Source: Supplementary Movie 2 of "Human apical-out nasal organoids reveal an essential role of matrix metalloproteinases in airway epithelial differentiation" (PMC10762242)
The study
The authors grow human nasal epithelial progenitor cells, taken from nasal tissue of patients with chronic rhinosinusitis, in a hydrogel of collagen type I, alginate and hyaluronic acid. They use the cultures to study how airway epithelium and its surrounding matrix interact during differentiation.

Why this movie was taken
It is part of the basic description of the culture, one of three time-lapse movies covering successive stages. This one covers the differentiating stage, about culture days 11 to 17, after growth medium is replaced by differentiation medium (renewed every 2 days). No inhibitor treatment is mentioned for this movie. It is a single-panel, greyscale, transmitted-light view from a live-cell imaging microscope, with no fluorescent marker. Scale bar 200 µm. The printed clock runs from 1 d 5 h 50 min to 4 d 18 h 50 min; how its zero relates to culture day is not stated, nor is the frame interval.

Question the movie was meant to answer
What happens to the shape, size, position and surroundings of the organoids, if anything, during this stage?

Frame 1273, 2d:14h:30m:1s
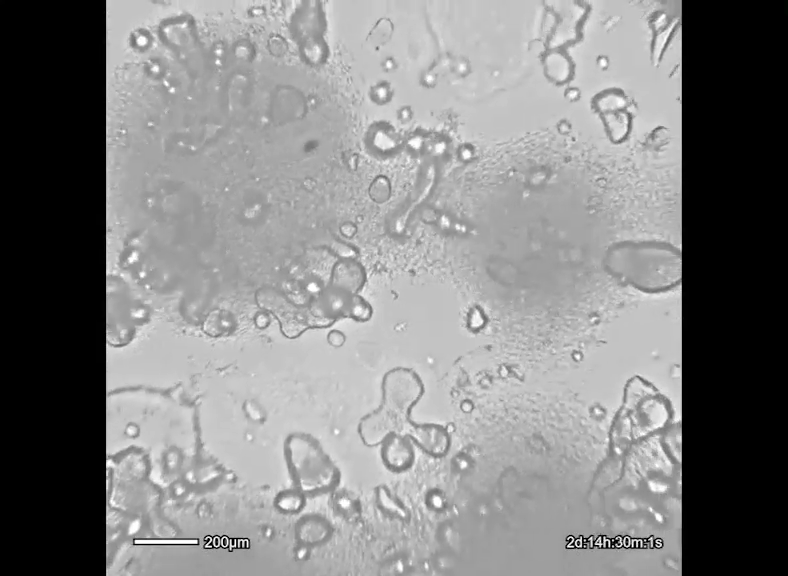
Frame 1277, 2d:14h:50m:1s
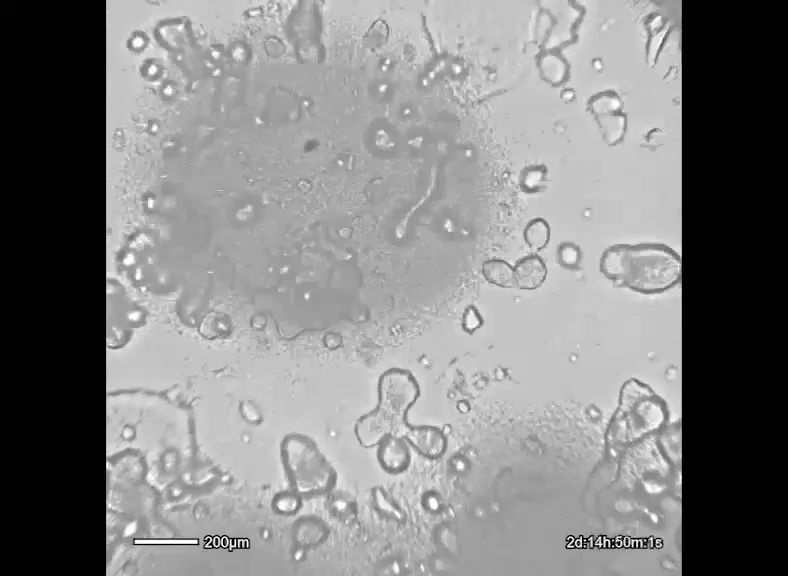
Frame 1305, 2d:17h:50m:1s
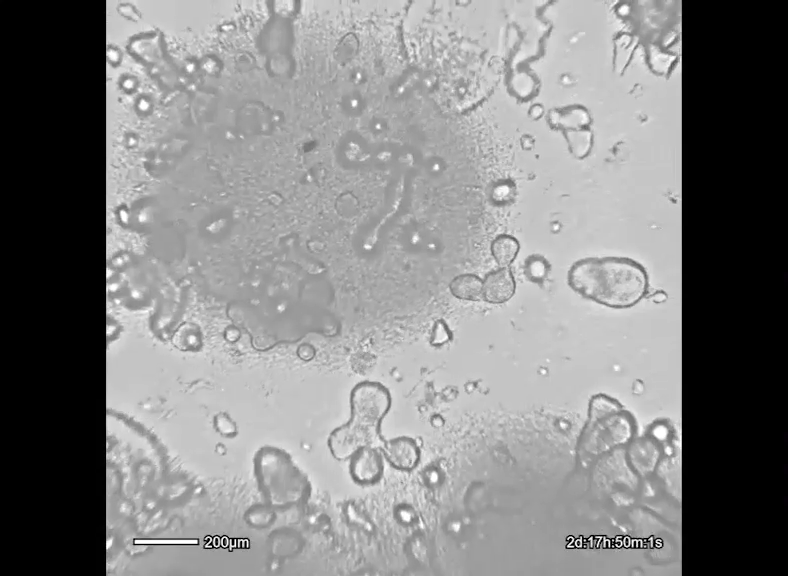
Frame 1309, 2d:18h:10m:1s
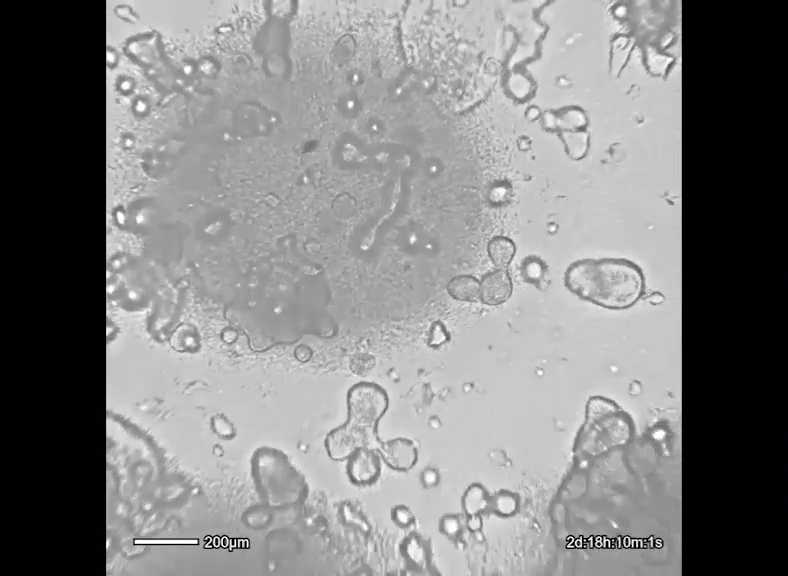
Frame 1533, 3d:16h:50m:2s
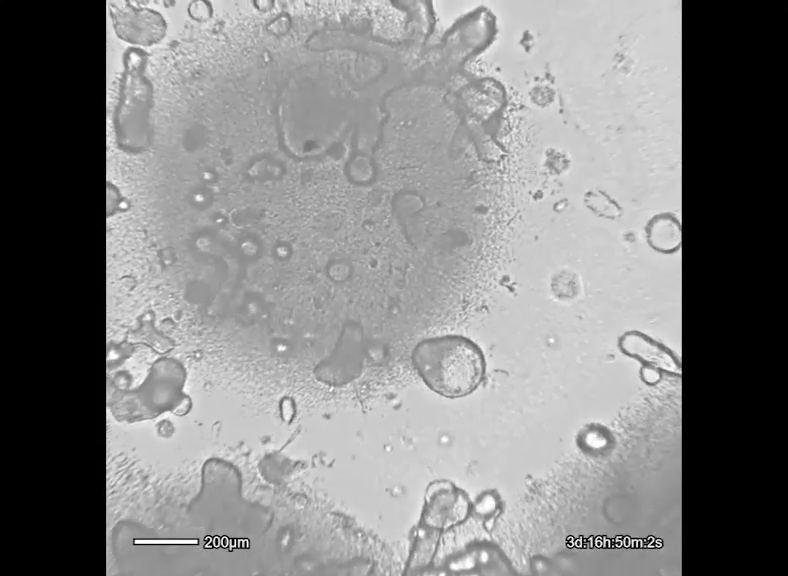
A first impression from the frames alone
A translucent sheet appears to be attached to an organoid and to become one of its rounded lobes. Seen: at 2d:14h-2d:18h a faint sheet with straight margins lies beside the lobed chain at the top. By 3d:1h40m a rounded translucent patch with a granular rim occupies the drift-corrected position. From 3d:6h50m it is the large left lobe, roughly 280 µm wide, of the branched organoid, and it persists to the end. The notes treated the travelling patches as possibly cells, possibly gel fragments, and did not follow this one. Inference: some translucent patches are spread epithelium that can exchange with thick, rounded organoid tissue (dewetting-like retraction). This is a direct clue to the identity of the other patches.

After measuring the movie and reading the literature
One flat patch rounds into an organoid lobe
In one event in a nasal organoid culture, a thin flat patch beside a branched organoid pulls in its edges over about a day, loses about half its outline area, and ends as one of the organoid's rounded lobes; whether the patch is made of cells was not tested.

First, what is missing. Nothing here tests whether the patch is made of cells, whether it is one layer with the organoid, or what pulls it in. That needs membrane and nuclear labels with z-stacks. The claim below rests on one tracked event.

The first reader thought that a faint, straight-edged sheet at the top of the second recording becomes the big left lobe of a branched organoid. The pixels support this. I re-centred the frames on the organoid's neck lobe. The sheet's left and lower margins then run without a break into those of the final lobe. No sheet leaves and no second lobe enters.

The sheet retracts. Its left margin moves in by about 170-180 µm and its lower margin by about 130 µm, while the far side of the organoid holds within a few pixels. In the first 14 h the margin advances 22-23 px and the gel beside it 4-5 px, so about 60 µm belongs to the sheet. After frame 1426 margin and gel move in together, which speaks against continued active retraction on that side. Outline area, drawn by hand, halves between frames 1366 and 1639. The boundary with the trunk blurs and the two travel as one body.

Two corrections. The granular look at frame 1276 is a focus or processing step. The beaded chain is not the partner; the branched organoid on the right is.

The counts narrow the claim. In Movie 2, 1 of 3 flat patches rounds up; one of the others stays angular until it leaves. In Movie 3, 2 of 3 become compact, and the one measured is confounded in part by an image jump and incomplete segmentation. None is seen in sampled frames of Movie 1. The reader's wider idea, that this identifies the other patches, is not supported.

My best explanation for this event is an epithelial sheet retracting and thickening into the organoid, about 60%. Folding out of plane (20%) and a gel flap (13%) are not excluded.

The paper reports branched organoids becoming spheroids and merging as gel degrades; I found no account of sheets in the text searched, Fig. 1 or Supplementary Fig. 1. Supplementary Figs. 3, 4 and 7 were read only as legends. Nasal epithelial sheets are known to form outward-ciliated spheroids in medium (PMC5364668), and kidney-cell sheets fold inward between collagen gels (PMC4149355). What is left as new is the setting: one patch, one organoid, inside a degrading gel.

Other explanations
(a) The same sheet folds, curls or tilts out of plane, so its projection shrinks without condensing: about 20%. For: doubled margin lines at 1309-1330; MDCK sheets in collagen fold from the edge; no z data. Against: the end state is a rounded, thick-looking lobe stable for many hours. Not excluded.
(b) Acellular gel flap or film drawn in over a lobe that was already there: about 13%. For: straight taut margins, degrading gel, no cell outlines, patches that stay angular. Against: the original margin becomes the lobe margin and no separate lobe outline is seen beneath it. Not excluded.
(c) Another organoid or lobe replaces the sheet: under 3%; rejected by unbroken kymographs.
(d) Focus or processing artefact only: under 3%; one contrast step exists, but margins move through many step-free frames while controls do not.
(e) Gel shrinkage only: about 2% for 1285-1426; it accounts for essentially all left-margin motion after 1426.
(f) Parts already joined out of field versus newly fusing: cannot be separated; affects 'attached', not the rounding.

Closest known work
NEAREST OPENED: PMC5364668 (passages): explanted nasal epithelial cells and sheets form spheroids with cilia facing out within about 24 h. Same: human nasal epithelial sheets become rounded bodies. Differs: fresh brush-biopsy sheets in medium, no hydrogel, not joined to an organoid.
PMC4149355 (opened, passages): MDCK sheets between two collagen gels fold from the periphery, migrate inward and form a luminal structure. Same: sheet edges move inward in collagen in time-lapse. Differs: kidney line, triggered by gel overlay, hollow product, isolated sheet.
PMC8097322 (abstract only): airway organoids fuse, faster without matrix; no sheets mentioned.
PMC9089294 (abstract only): apical-out airway organoids from 2D-expanded bronchial cells without matrix.
PMC11908352 (abstract only): active wetting in epithelial tissues; a related framework, not this system.
PMC10762242 (source, opened): branched-to-spheroid change and merging.
LEFT AS NEW: only the setting, one flat patch retracting into a lobe of a branched organoid inside a degrading gel.

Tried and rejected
Replacement by another lobe: rejected by kymographs. Drift or gel shrinkage as sole cause: rejected for 1285-1426, accepted for left-margin motion after 1426. Focus step as sole cause: rejected, but it explains the sudden granular look at 1276. Integer-step patch tracking was coarse and one gel point slipped (+10 px); replaced by sub-pixel tracks. A first sub-pixel run failed with a code error. The scale bar was first misread by including its label; corrected in a check. Movie 3 core segmentation failed at frame 1171 and gave smaller cores at 225-301 than at 351, against a steady shrinkage; I judge it caught part of the patch, but this was not checked. The general claim that travelling patches are epithelium that rounds into organoids: rejected as unsupported, since 2 of 3 in Movie 2 did not round in view.

